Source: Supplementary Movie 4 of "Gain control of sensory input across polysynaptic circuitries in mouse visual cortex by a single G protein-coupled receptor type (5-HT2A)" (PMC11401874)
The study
The authors put a light-activated receptor, mouse melanopsin targeted to 5-HT2A receptor domains (mOpn4L-5-HT2A, designed to trigger Gq signalling), into chosen types of cortical neuron and test its effect on neuronal activity.

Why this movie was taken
It is part of the test of the tool in tissue. A 250 µm coronal slice including primary visual cortex (V1), from a NEX-Cre mouse, expresses mOpn4L-mCherry-5-HT2A and the calcium sensor GCaMP in pyramidal neurons. Green is GCaMP, brighter when calcium rises; mCherry is not shown. The slice is under U73122 (10 µM in the methods), a phospholipase C antagonist used to block the Gq pathway. The list names only U73122; companion movies show no drug, TTX+CNQX, or all three. Two-photon imaging at 965 nm; a figure legend describes blue-light activation during the 3 min recording. Single panel; printed clock 0.00 to 180.31, apparently seconds, about 0.73 s per frame. No scale bar.

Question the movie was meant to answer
With U73122 present, does calcium in the neurons change during the recording, and if so in which cells and when?

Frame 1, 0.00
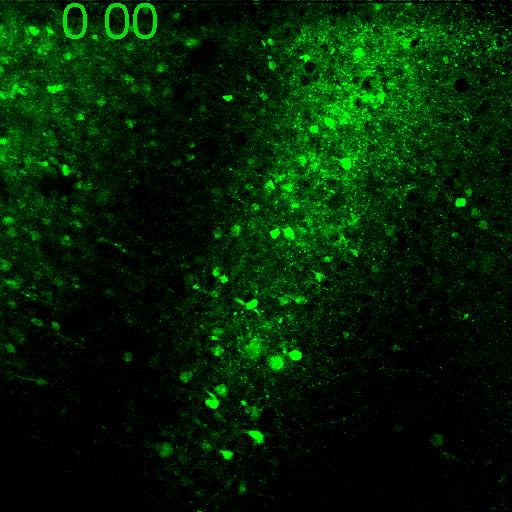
The cells here are cortical pyramidal neurons, the excitatory glutamatergic cells that Cre targets in NEX-Cre mice, in a slice that includes V1. Their somata lie in a neuropil of dendrites and axons, through which they can still excite one another. The engineered receptor is designed to couple light to Gq. Gq normally activates phospholipase C, which splits PIP2 into IP3 and diacylglycerol. IP3 releases calcium from the endoplasmic reticulum, while PIP2 loss and diacylglycerol signalling can close potassium channels and depolarise the cell, so spikes admit more calcium. U73122 should cut this chain at phospholipase C, so a remaining rise would point to incomplete block, a parallel pathway, spontaneous firing or the drug's known off-target effects on calcium stores.

At this starting point GCaMP reports an uneven baseline. A minority of somata are bright, some with the base of a dendrite visible, among many dim ones. Two zones of labelled neuropil are separated by a weakly labelled strip, probably reflecting patchy expression; the round dark gaps are probably unlabelled somata or vessels. One frame cannot separate high resting calcium from abundant sensor, or from poor health in cells near the cut surface, so only later changes within the same cell will be informative.

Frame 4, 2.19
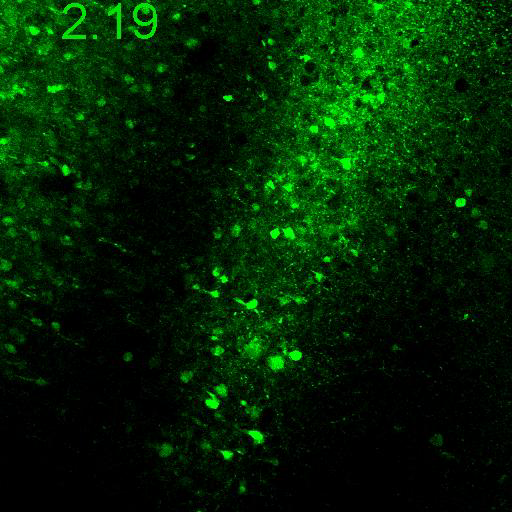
One pyramidal neuron fires up strongly while most others stay at baseline. In the deeper part of the more strongly labelled zone, just below a pair of bright somata, a cell that was dim through 1.46 shows a bright soma and proximal dendrite at 2.19, its GCaMP signal more than doubling within one 0.73 s frame. A jump this quick, in soma and dendrite together, probably reflects a burst of spikes opening voltage-gated calcium channels, which needs no phospholipase C and which U73122 would not be expected to block directly. Release from stores could also raise calcium, but one frame cannot show a time course.

It is not quite alone: at the deep end of the zone a faint soma flickers up at about 1 to 1.5, and a small body beside a bright soma there brightens at 2.19. The brightest somata, including the close neighbours of the strong responder, do not visibly change, but many of their pixels are at the top of the recorded range, so a further rise in them could be hidden.

Because the start of the blue light is not marked, these events could be spontaneous and do not yet show a receptor response.

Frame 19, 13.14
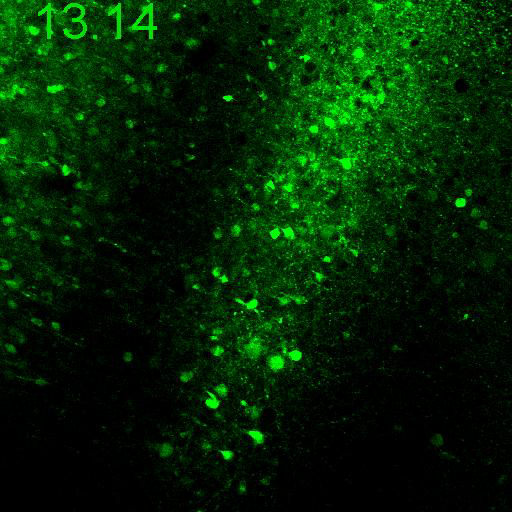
The neuron that fired clears its calcium and returns to rest while several others take their turn. Its soma and proximal dendrite lose half of the rise by about 4.5 to 5 and are near baseline by about 8, a near-instant rise and slower fall that fit a short spike burst. Membrane pumps, sodium-calcium exchange and uptake into the endoplasmic reticulum probably remove the calcium, and GCaMP's own unbinding adds to the decay. Recovery shows that this cell can still clear calcium despite the drug.

Two more neurons, one in the weakly labelled strip beside the superficial part of the strong zone and one near the slice region above it, light up together from about 5 and fade by about 9. A ring-shaped cell next to a round dark gap on the outer flank flashes at 2.92, and the faint deep soma flashes at 8.76. From about 12, a dim soma between the closely spaced pair and the adjacent bright pair rises over two to three frames and is still climbing at 13.14, slower than the first cell, as a train of spikes or some store release would look.

These are separate, scattered cells, and the neuropil does not follow them, so no sustained population response of the kind expected from Gq drive has appeared.

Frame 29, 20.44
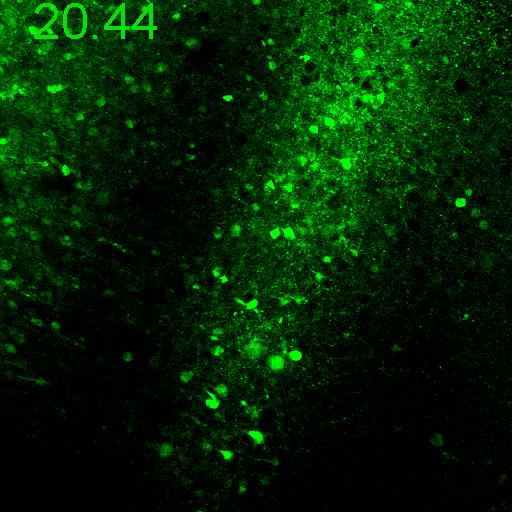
Single neurons keep firing while the network as a whole shows no shared rise. The dim soma that was climbing at 13.14, between the closely spaced pair and the adjacent bright pair, peaks at 13.87 at about three times its resting signal and is back at baseline by about 19. Its rise and fall each take a few seconds, so it probably fired a train of spikes rather than one short burst.

At the deep end of the strong zone, the faint soma with a thin process flashes at 20.44: soma and process together double their signal in one frame. Neighbouring cells at the same depth do not brighten with it, so a focus shift cannot explain it and calcium entry during one or a few spikes is the likely cause. A second faint soma just deeper flickers at 14.6 and 19.7, and a third, beside a large bright soma, begins a larger rise at about 20. The ring-shaped cell on the outer flank flashes once at about 16.

Sparse activity like this is compatible with spontaneous firing. The absence of a shared rise is compatible with U73122 holding back Gq signalling, but equally with light that has not yet arrived, so it cannot yet be credited to the drug.

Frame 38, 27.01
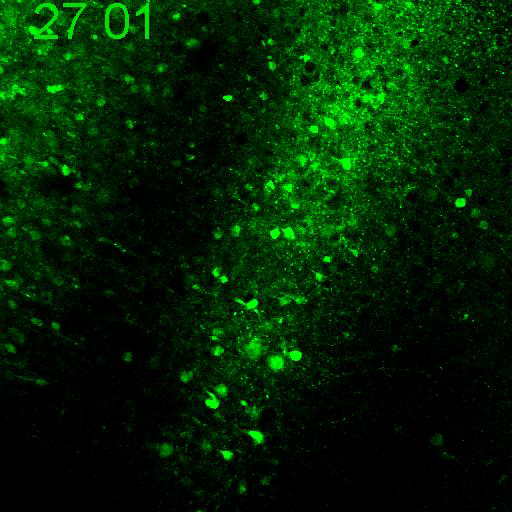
Calcium activity shifts to cells that had been quiet, including the first events that last. In the second labelled zone, across the weakly labelled strip, one soma about doubles its signal at 21.90 and stays raised, with renewed steps, through 27.01; a second soma a little more superficial has climbed over the same seconds. Calcium held up for several seconds, with steps, probably reflects repeated spiking in these two neurons, although slower release from stores would also prolong it. Two cells are not a population response, but a rise of this length is the kind to compare with the light timing.

At the deep end of the strong zone, the soma beside a large bright cell peaks at about 22 and decays by about 27. The faint soma with the thin process looks dim at 27.01 only because it is between flashes: it fires at 22.6, 24.1 and 26.3, each flash gone within a frame or two. The deeper faint soma also keeps flashing, at 22.6, 24.1 and 27.0.

The neuropil changes little, and there is no widespread, progressive calcium leak of the kind a large off-target effect of U73122 on stores might cause.

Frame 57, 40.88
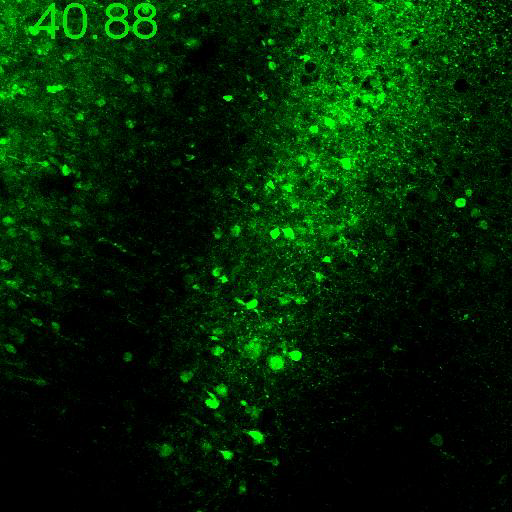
Two pyramidal neurons in the second labelled zone carry a sustained calcium rise while most of the slice stays near rest. The soma that stepped up at 21.90 reaches almost three times its resting signal between about 31 and 35, then declines, still raised at 40.88; its more superficial neighbour peaks at about 32 and also falls slowly. A plateau of ten seconds or more built from steps probably reflects prolonged or repeated spiking, with calcium entering faster than it is cleared. Incomplete block of phospholipase C could contribute, but only these two cells behave so.

In the weakly labelled strip, two neighbouring somata beside the superficial part of the strong zone flash together at 34.3, as a shared input would produce. At the deep end of the strong zone, the faint soma with the thin process flashes about every 2 s, seven times in this interval, including at 40.88. Two other small cells there flash just as briefly but at different moments, so each follows its own firing pattern and focus drift is not the cause.

The excitation does not recruit the surrounding cells, so recurrent excitation probably stays below threshold.

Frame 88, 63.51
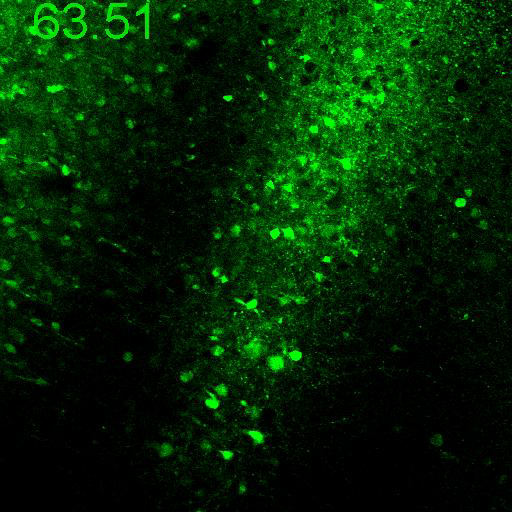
More neurons become active, each on its own schedule. The ring-shaped cell beside the round dark gap, which had flashed briefly several times, fires more strongly at 54.02, is still visible at 56.21, fades, then rises again at 59.13 and holds a raised level through 63.51. Its ring form is expected when GCaMP fills the cytoplasm but is largely excluded from the nucleus. Several seconds of raised calcium after a step-like rise probably means a train of spikes; residual Gq signalling through incompletely blocked phospholipase C would look similar.

On the flank facing the weakly labelled strip, a dim soma begins irregular brief transients, at 45.3 and then repeatedly from 51.1. The neuron that fired at 2.19 fires again at about 46 and clears within about 5 s. Around 50 to 51 some ten cells scattered over both zones and the strip rise within about two seconds, including one at the strip-facing edge of the deeper half that stays active to about 58. That many near-coincidences could arise by chance among cells firing this often, but a weak shared synaptic drive is possible.

The two sustained cells of the second zone have decayed, and the faint deep soma keeps flashing. The active cells are still a small minority.

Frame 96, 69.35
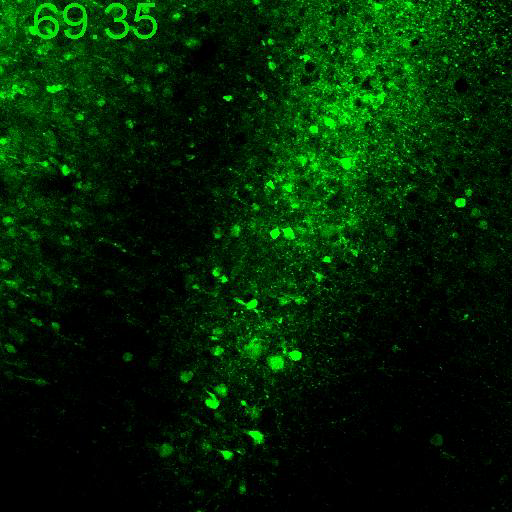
Activity is at its liveliest so far, though still confined to scattered neurons. The ring-shaped cell beside the round dark gap falls from its raised level at 63.51 to background by about 69, so it has cleared its calcium, which argues against failing health or a permanently maintained Gq response.

The dim soma on the flank facing the weakly labelled strip reaches the peak of its run of transients: already rising at 64.24, brightest at 65.70 at about four times rest, still raised at 67.16, with a further small step at 68.62 before nearing rest at 69.35. Because brief transients preceded this peak for over ten seconds, it looks like accelerating spike bursts summing in one cell.

Between 64 and 66 several other neurons rise and decay too: a soma in the strip near the superficial end of the strong zone, and a few in the strip's deeper part and the adjoining edge of the second labelled zone. One of them jumps to more than three times rest in a single frame and does not repeat. The overlap is loose and only borderline against chance, so it suggests at most a weak common input. Most labelled cells do not join, and without a marked light onset the pattern cannot be assigned to the receptor.

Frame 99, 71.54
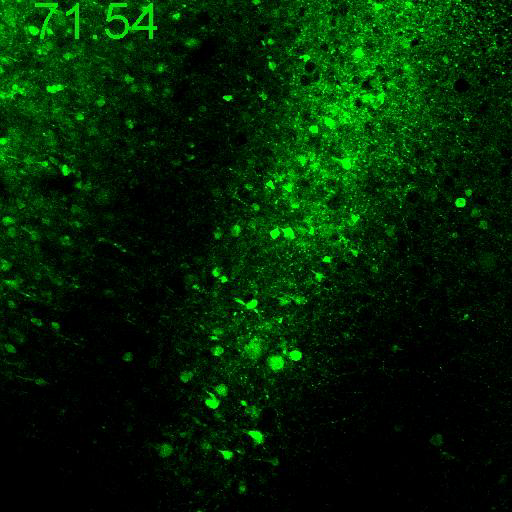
At least three neurons in the strongly labelled zone raise their calcium in the same 0.73 s frame. One soma lies on the flank facing away from the weakly labelled strip, the second is a fainter body between it and the adjacent bright pair, and the third is a small dim soma just deeper than that pair. All are at baseline at 70.08, jump at 70.81 by half to double their signal and are still raised at 71.54. A weaker rise appears at the same moment in a soma at the strip-facing edge of the deeper half.

A rise within one frame fits spikes opening voltage-gated calcium channels better than a slow build-up through Gq. Because three of the cells lie close to one another in one part of the zone, a common synaptic input is a reasonable guess, but a shared receptor response or chance would look the same. Cells in between that are not near the recording's ceiling do not brighten, and the neuropil as a whole shows no jump, so a focus shift is an unlikely explanation and the network as a whole has not been recruited.

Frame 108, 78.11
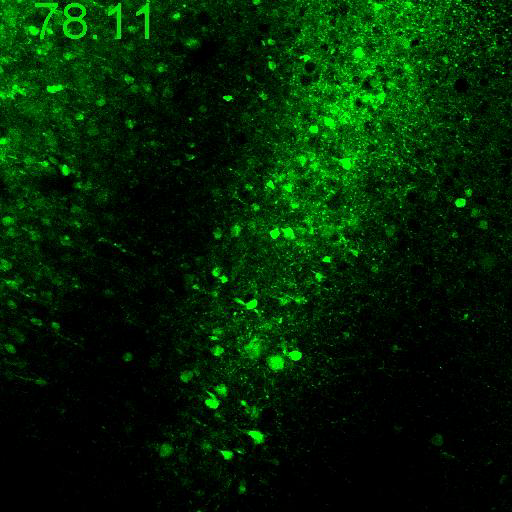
The neurons that rose together recover at different speeds, so their shared start does not mean a shared calcium load. The soma on the flank facing away from the weakly labelled strip loses most of its rise by about 75 and is at baseline by 78. The small dim soma just deeper than the adjacent bright pair is largely back by about 74.5. The fainter body between them falls far more slowly, keeping about half of its rise at 78.11. The fast decays fit short spike bursts followed by extrusion and store uptake. The slow one could reflect continued firing, slower clearance, or signal from more than one overlapping process.

Because each cell decays on its own course while its surroundings hold their level, a focus shift is not the explanation.

New cells follow: the neuron that fired at 2.19 and 46 fires again at 77.38, a soma deeper in the zone starts to rise at the same time, and the faint deep soma and its neighbour go on flashing every second or two, the neighbour after more than 20 s of silence. Activity passes from cell to cell without building on itself, so any shared drive was brief or weak.

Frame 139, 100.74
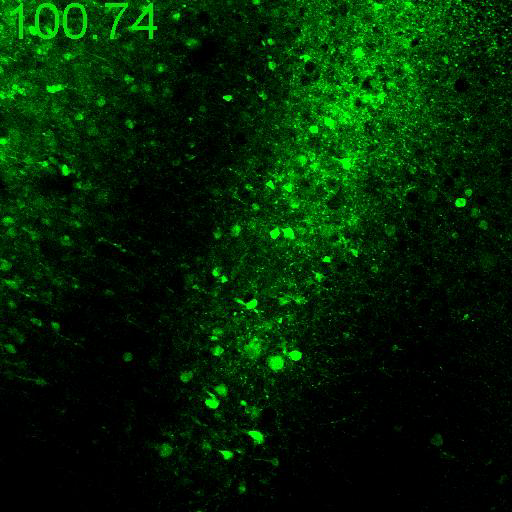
Scattered neurons keep producing calcium transients throughout 78.11 to 100.74, so the network has not gone quiet even though the two ends of the interval look alike. The soma deep in the strong zone that started rising at 77 peaks at about 79. The two neighbouring somata in the weakly labelled strip flash together again near 84.7, as they did at 34.3, which strengthens the case for a shared input to that pair. The dim soma on the strip-facing flank, whose calcium peaked at 65.70, fires a new series between about 85 and 90, and the neuron first seen at 2.19 fires at 87.6 and 89.8. The ring-shaped cell flashes at about 90.5, and small somata at the deep end fire from about 92. Most of these events rise within a frame and decay in a few seconds, as spike bursts would.

The faint deep soma with the thin process flashes about a dozen times, including at 100.74. Its soma and process brighten together while nearby cells do not, so this is regular firing and not focus drift.

More than half the recording has passed without a shared, sustained rise. That is compatible with phospholipase C block, but continuing activity also shows that the slice is excitable under the drug.

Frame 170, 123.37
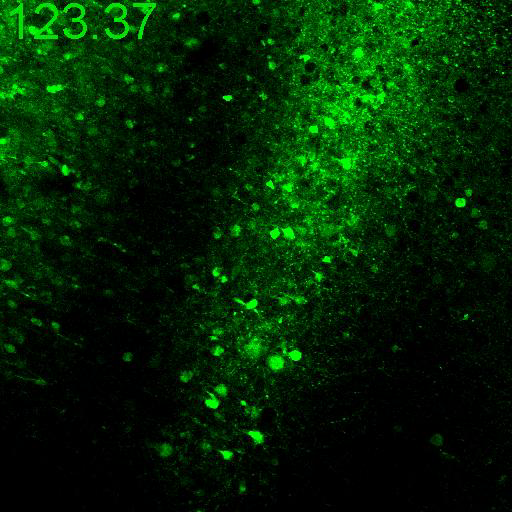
About twenty neurons produce brief calcium events between 100.74 and 123.37, again without drawing in the rest of the network. The dim soma on the strip-facing flank fires a third series from about 112, ending with a large transient near 122. The soma on the opposite flank, one of those that rose at 70.81, now flashes repeatedly between about 107 and 118 from a slowly rising baseline. The soma between the closely spaced pair and the adjacent bright pair, quiet apart from a small event near 50, fires strongly at 119.7, and small somata at the deep end fire around 109 to 112. In the weakly labelled strip a previously silent dim soma shows its first transients, at 103.7 and 111. Re-firing of the same cells, with recovery in between, fits neurons that hover near threshold.

The faint deep soma and the small cells near it continue to flash about every 2 s, so its dimness at 123.37 is only a gap between flashes.

Slow axial drift does affect some cells: the lower of the closely spaced pair dims gradually. Such gradual, one-way change is easy to tell from the fast transients. Earlier activity has not started lasting network excitation, which block of phospholipase C could explain but low recurrent drive could too.

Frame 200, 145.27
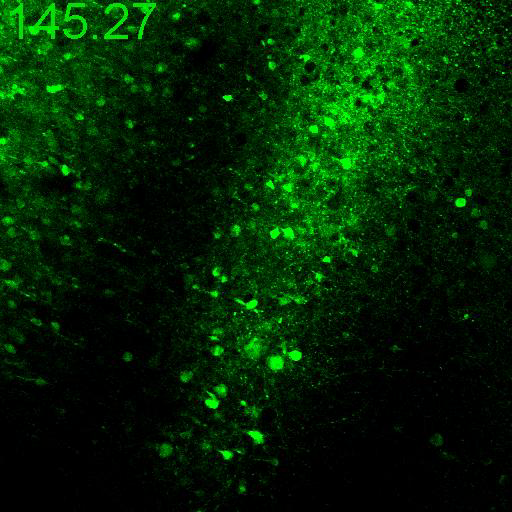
The neuron beneath the two closely spaced somata, the same one that fired at 2.19, enters a maintained active state while most of the network does not. It is at rest through 127.75, rises over 128.48 to 130.67 to the level of its first large event, then swings up and down through 145.27. Its signal has weakened by 134.32 but between peaks it no longer falls back to rest, unlike every earlier event in this cell. Bursts arriving before calcium has been cleared would sum in this way. Slow store release, through incompletely blocked phospholipase C or an off-target effect of the drug, could raise the floor too, but the rapid swings point to spiking. The upper of its two neighbours holds steady and the lower only dims slowly, so focus drift does not explain it.

In the weakly labelled strip, the dim soma that had begun firing also steps up from about 127 and stays at roughly twice its resting level. The soma between the closely spaced pair and the adjacent bright pair fires a large prolonged event from 140, and a deep-end soma peaks near 131.

Late in the recording under U73122, then, a few cells shift from brief transients to lasting calcium, still without a population-wide response.

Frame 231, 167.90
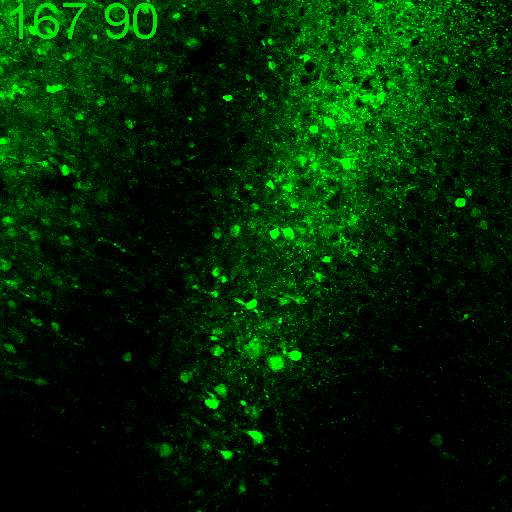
Lasting calcium rises strengthen in a few neurons while the population stays unrecruited. The neuron beneath the two closely spaced somata dips near 150, rebounds at about 152 and then stays two to three times above rest, still fluctuating, through 167.90. The ring-shaped cell beside the round dark gap flashes at 156.22, steps up at 159.87 and does not return to its earlier level by 167.90. Both rises come in steps of one or two frames, which focus drift would not produce, so calcium is the better reading. Repeated spiking could hold it up; slow store release through incompletely blocked phospholipase C, an effect of U73122 on stores, or declining cell health would look similar. The strip soma that stepped up at about 127 also remains raised.

Other cells still fire briefly: somata in the strip and second zone around 153 to 156, the deep-end soma beside a large bright cell at about 161, and the two neighbouring strip somata together again at 165.7. The faint deep soma flashes about every 2 s.

The adjacent bright pair looks constant, but with most of its pixels at the recording's ceiling it could not show a rise. Three cells with maintained calcium are not the widespread response that strong Gq drive should give.

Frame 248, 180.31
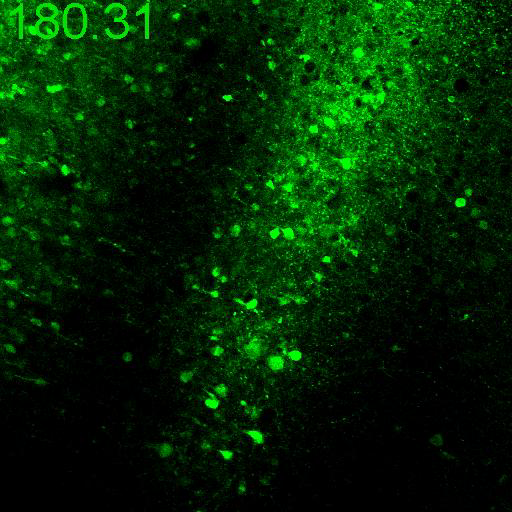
The recording ends with a handful of pyramidal neurons holding raised calcium in an otherwise unrecruited network. The neuron beneath the two closely spaced somata settles onto a plateau about three times its resting signal, so close to the recording's ceiling that its true level may be higher, with a fine process visible beside it. The ring-shaped cell beside the round dark gap climbs further and at 180.31 is as bright as in its strongest earlier event. The strip soma stays at about twice rest, and a deep-end soma beside a large bright cell is also above its earlier baseline. In the first of these the swings have merged into a steady level, as very frequent spiking or failing calcium clearance would produce.

Brief firing continues elsewhere. Two dim cells at the deep strip-facing edge show large transients near 177 to 178, and the faint deep soma flashes until about 178.

Over three minutes under U73122, about forty scattered neurons changed, most by brief transients and a few by late lasting rises. The lack of a population-wide rise fits phospholipase C block. The late rises could be residual Gq drive, prolonged firing or a side effect of the drug, and only light timing and matched no-drug data could separate these.

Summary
Cortical pyramidal neurons raise calcium when spikes open voltage-gated channels, or when Gq, through phospholipase C and IP3, releases it from stores. Under U73122, calcium changed in about forty scattered neurons, a small minority of the labelled cells, and never in the whole population.

Most events rose within one or two 0.73 s frames and decayed over seconds, as spike bursts would. They began at once and continued to the end, with roughly ten to twenty cells active in any ten seconds. A faint deep soma and its thin process flashed together more than 80 times. Two cells in the second labelled zone stayed raised for ten seconds or more around 22 to 41, and at least three neurons rose in the same frame at 70.81.

Late in the movie a few cells kept their calcium up. The neuron beneath two closely spaced somata, which fired at 2.19 and several times later, became continuously active from 128.5 and ended on a plateau about three times rest. The ring-shaped cell by the round dark gap stepped up from about 160 and was still rising at 180.31. A soma in the weakly labelled strip stayed at twice rest from about 127. Their stepwise rises are unlike slow focus drift, which only dimmed or brightened some cells gradually.

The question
Yes, calcium changes under U73122, in scattered cells throughout the recording. Brief transients dominate, with loose clusters near 50 to 51 and 64 to 66 that chance could almost explain. Lasting rises are confined to a few cells, chiefly after 127. No shared, sustained rise appears. The brightest somata are at the recording's ceiling, so an increase in them could be missed.

The movie only partly tests the drug. Both no-drug movies also show scattered transients, with some lasting rises, so such activity is not peculiar to U73122. The movie with U73122, TTX and CNQX together shows almost none, while TTX and CNQX alone leave some. This suggests that most events here need spikes or synaptic transmission, but fields, labelling and display levels differ too much to compare amounts. Light onset is unmarked and receptor expression is not shown. U73122 can itself weaken transmission: in cultured neocortical neurons it cut the readily releasable glutamate pool by about 73% (PMC10228687), so missing network recruitment need not mean blocked Gq.

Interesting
1. The neuron that ends on a plateau first fired isolated bursts with full recovery. Bursts arriving faster than calcium is cleared may sum; residual Gq drive or a drug effect on stores could add a floor. I am confident of the change, not of the cause. Cell-attached recording, with the inactive analogue U73343 and store depletion, would test this, although that analogue also affects release (PMC10228687).

2. A few deep cells flash about every 1.5 to 2 s, each at its own times. This looks like intrinsic pacing more than shared synaptic input, a moderate guess because 0.73 s sampling may miss spikes. CNQX alone should spare intrinsic pacing and TTX should stop it.

3. Two neighbouring strip somata flashed together at 34.3, near 84.7 and at 165.7, although one also fired alone. Common input or a direct connection is likely. Paired recording would tell.

4. Some somata stay bright and evenly filled. In neonatal cortical slices, GCaMP-filled neurons are commonest near the cut surface and do not join network activity (PMC11232372), so these may be injured cells. This is a moderate guess, since clipping hides changes; a death stain and lower gain would test it.

